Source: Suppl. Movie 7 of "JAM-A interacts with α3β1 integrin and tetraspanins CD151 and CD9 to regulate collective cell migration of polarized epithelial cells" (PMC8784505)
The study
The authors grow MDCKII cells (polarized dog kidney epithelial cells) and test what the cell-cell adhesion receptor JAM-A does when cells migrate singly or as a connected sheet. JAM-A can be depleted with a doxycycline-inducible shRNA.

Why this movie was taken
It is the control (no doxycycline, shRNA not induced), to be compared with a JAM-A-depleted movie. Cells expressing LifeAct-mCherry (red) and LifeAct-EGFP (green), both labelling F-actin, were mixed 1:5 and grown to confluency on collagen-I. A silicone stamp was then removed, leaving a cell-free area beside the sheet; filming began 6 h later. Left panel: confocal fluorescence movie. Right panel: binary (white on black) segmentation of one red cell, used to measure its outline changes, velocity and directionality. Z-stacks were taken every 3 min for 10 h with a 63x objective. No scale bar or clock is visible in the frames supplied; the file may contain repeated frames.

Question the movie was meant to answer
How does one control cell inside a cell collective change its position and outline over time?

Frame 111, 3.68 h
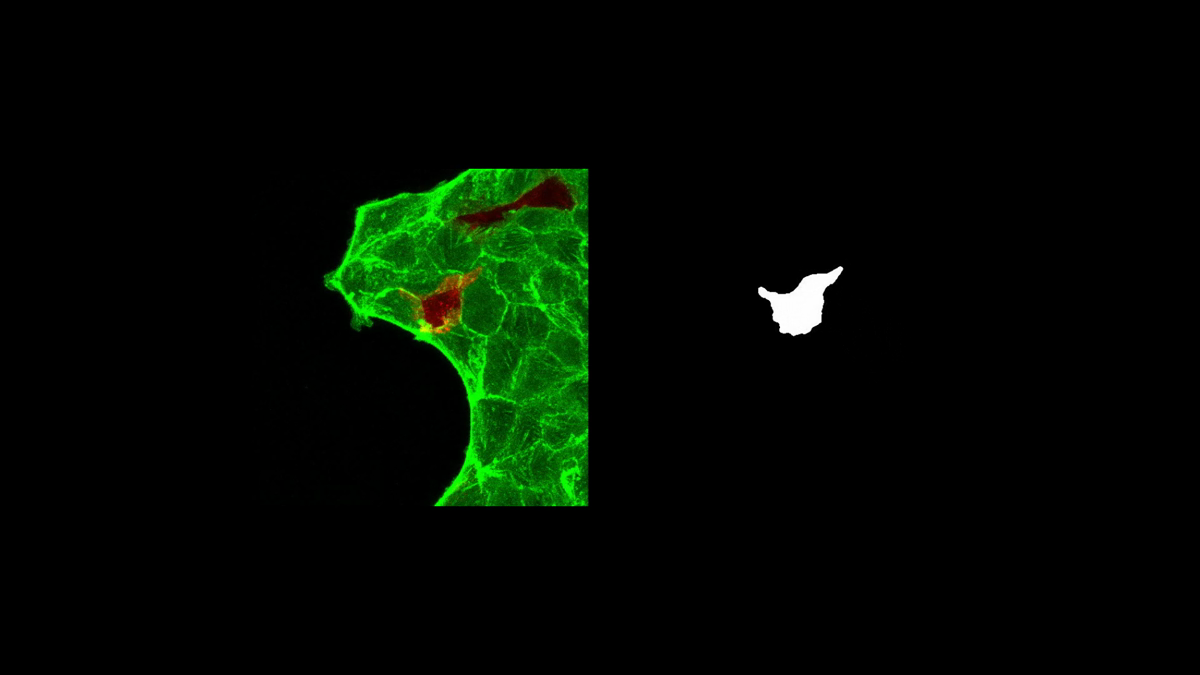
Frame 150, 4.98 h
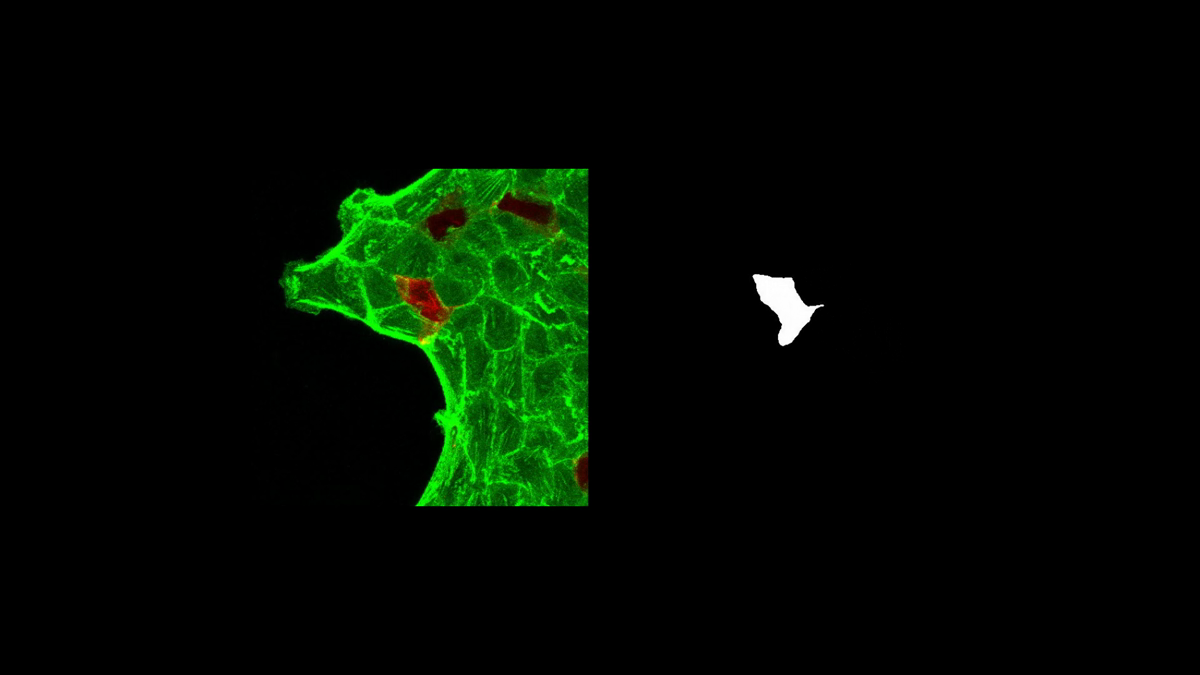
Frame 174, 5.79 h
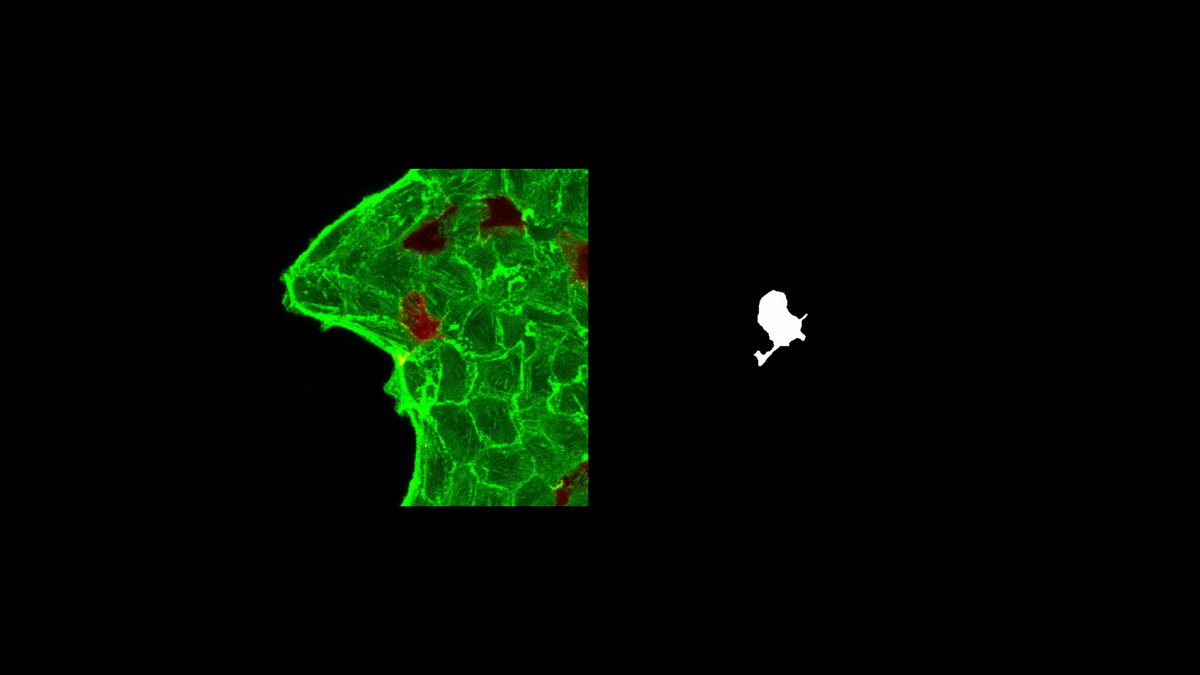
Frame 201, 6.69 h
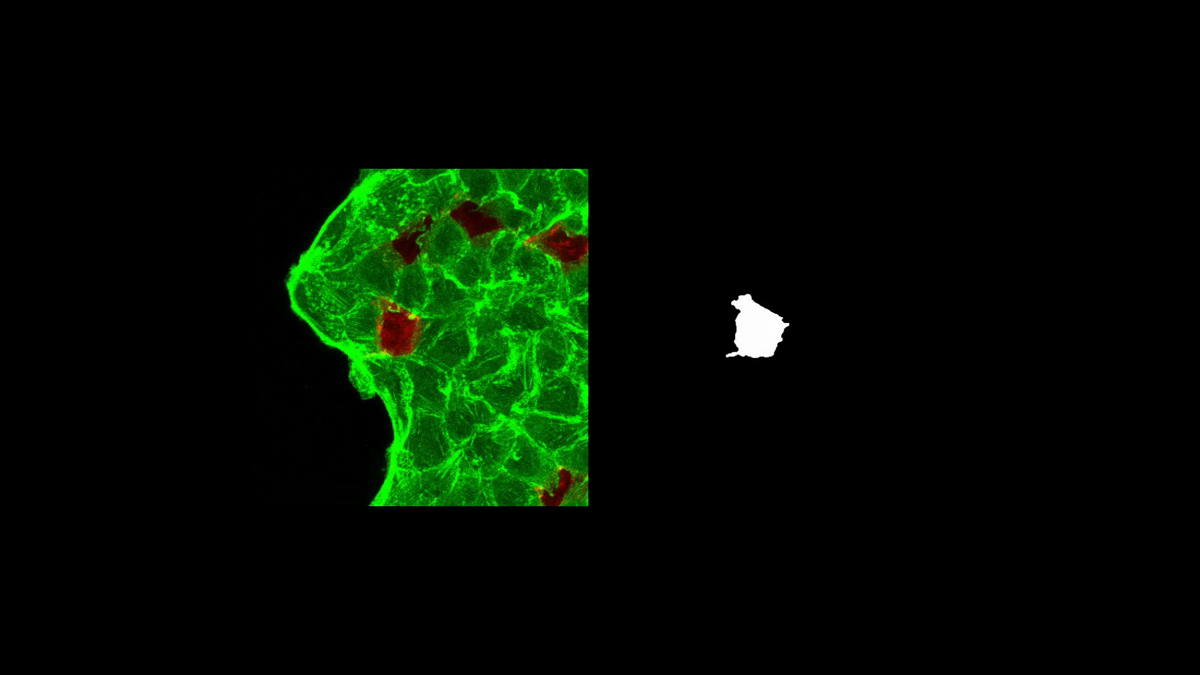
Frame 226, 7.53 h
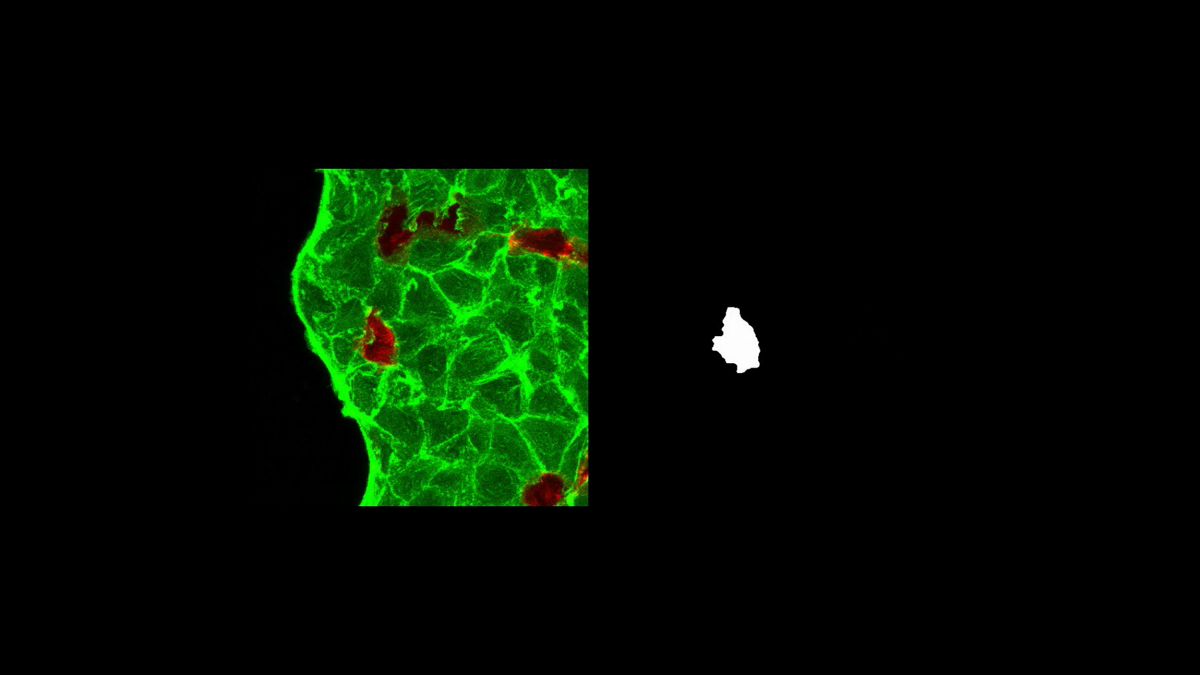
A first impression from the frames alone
A covered follower cell's foot sits at an inward kink in the margin cable, and the kink rounds off as the contact is lost. Seen: from about 4.3 to 5.7 h the bright mixed-signal foot lies at the corner where the straight cable on the leader's flank meets the concave cable. This corner points into the tissue. The foot and the corner travel together while the connection to the body thins to a thread. By 6.25-6.56 h the thread has left the outline, only faint mixed signal remains, and the margin there is a smoother curve. Established: a line under tension kinks where a point force or a stiffer junction acts on it. Inference: this cell, which no longer owns free edge, may pull the cable inward through one junction, so a follower would help shape the margin. My notes treated the foot only as something that might carry the cell. Alternatively, the kink is a cell-cell vertex between two border cells and the foot merely sits there.

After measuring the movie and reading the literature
Edge corner follows neighbours; a pull is untested
In one migrating kidney-cell sheet, a marked cell's thin foot sat at an inward corner of the edge where two neighbours met; in all three large sharpenings of this single corner the neighbours advanced past it rather than the corner moving inward, although whether the foot briefly held the edge back was not tested.

The tests that would decide this (cutting the thread, imaging force, myosin or junction proteins) cannot be run on these movies, and there is one event. What follows concerns one corner beside one cell.

The first reader saw the foot of a covered red cell at an inward corner of the sheet's actin cable, which rounded off as the foot was lost, and asked whether the cell pulled the edge inward.

The foot is real. A mixed red/green spot sits just inside the margin at frames 129-190 and moves with it; a red thread to the body fades by 187-195. The corner is real but unsteady. It was a shallow bend (median 32 degrees) while the contact was largest, sharp at frames 162-176 (median 62), 39-44 at 177-179 with the foot attached, 45-65 at 180-190, 25-39 at 192-198 once the red had gone, and 33-48 at 199-208 with little red.

I then asked whether the corner was drawn in or passed by. In 3 of 3 rises of at least 20 degrees, a neighbour's edge advanced further than the corner. The corner moved inward in 0 of 8 rising steps. Close-ups show lamellipodia of the neighbouring green cells, whose junction meets the margin at the foot. I therefore read it as a notch between two unevenly advancing neighbours. That cause is inferred.

Some results go the other way. In 15 of 15 falling steps the corner moved outward, and at 186-196, as the foot vanished, it advanced 12.6 px while the edge on either side moved under 2 px. A released tether would do this; so would a tense concave cable straightening by itself. A thin taut thread may carry load, so the negative link between contact size and angle (rho -0.62) does not rule out a tether. Active inward pulling is unlikely; passive holding is not excluded.

The comparison with corners lacking red is weaker than I first wrote. Only one clear green-only vertex was verified by eye, in movie 6, which is JAM-A-depleted: 47-65 degrees over frames 40-110, against up to 69 at the foot. Examples from this movie and control movie 5 proved to be arcs or lamellipodium bases and are withdrawn. No matched control vertex was found.

The source figures opened (2, 3, 6, 7) and the supplement text do not report margin shape. Coupling of crawling and cable with edge curvature is published (PMC4510701), as is follower pulling at the margin (PMC6110746). Little beyond one example is new.

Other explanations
1. The follower actively pulls the edge inward, about 5%. For: a straight thin thread when the corner is sharpest. Against: inward motion in 0 of 8 rising steps; shallow bend while the contact is largest.
2. The foot is a passive tether that holds the corner back while the neighbours advance, about 12%. For: corner moves out alone as the foot is lost at 186-196; a thin taut thread can bear load, so the -0.62 correlation does not exclude it. Against: relaxation at 174-178 with the foot attached; return at 196-199 with almost no red; the corner advances 18.5 px during 168-174 while tethered.
3. The green-green junction, or substrate adhesion under it, holds the corner back and the foot is a bystander, about 10%. Not separable here from the best explanation.
4. Artefact, about 3%. The corner is visible by eye and stable over thresholds 20-60, but lamellipodia included in the outline raise the angle.

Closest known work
Nearest opened: PMC4510701 (opened by keyword). Edge curvature sets the balance of crawling and purse-string; the cable is continuous across curvatures and may pull the edge forward or back. Same: crawling neighbours plus a tense cable shape the edge. Differs: no follower foot or single vertex. What is left as new is only this one annotated example.
PMC6110746 (opened by keyword): followers pull on future leaders in MDCK and HaCaT sheets, and imposed pulling transiently breaks the peripheral actin cable. Same: follower force reaching the margin. Differs: leader emergence, not an inward corner.
PMC10482382 and PMC12527913 (not opened; openings only): crawling at convex and cable at concave edges.

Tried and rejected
Withdrawn from my first report: the 72-deg bend in this movie (frame 274) and the 77-deg bend in movie 5 as green-only vertices. By eye the four main-movie examples are smooth arcs or lie beside the lower image border, and the four movie 5 examples are arcs or the bases of lamellipodia. The angle measure does not separate a corner from a tight arc. Movie 8's sharper bends (up to 138 deg) are unverified and partly between lamellipodia.
Late frames 256-300, same cell near an outward corner (57-96 deg): red lies 21-40 px from the outline, contact not established, not used.
Threshold 110: outline broke into tissue. First script ran out of memory.
Red counts at the movie 6 vertex (up to 19): red/green 99th percentile 0.35-0.42, against about 0.9-2.1 at the foot in the main movie and 0.4-0.5 there in two frames with little or no foot (195, 201); read as green bleed-through, though display scaling differs between movies.

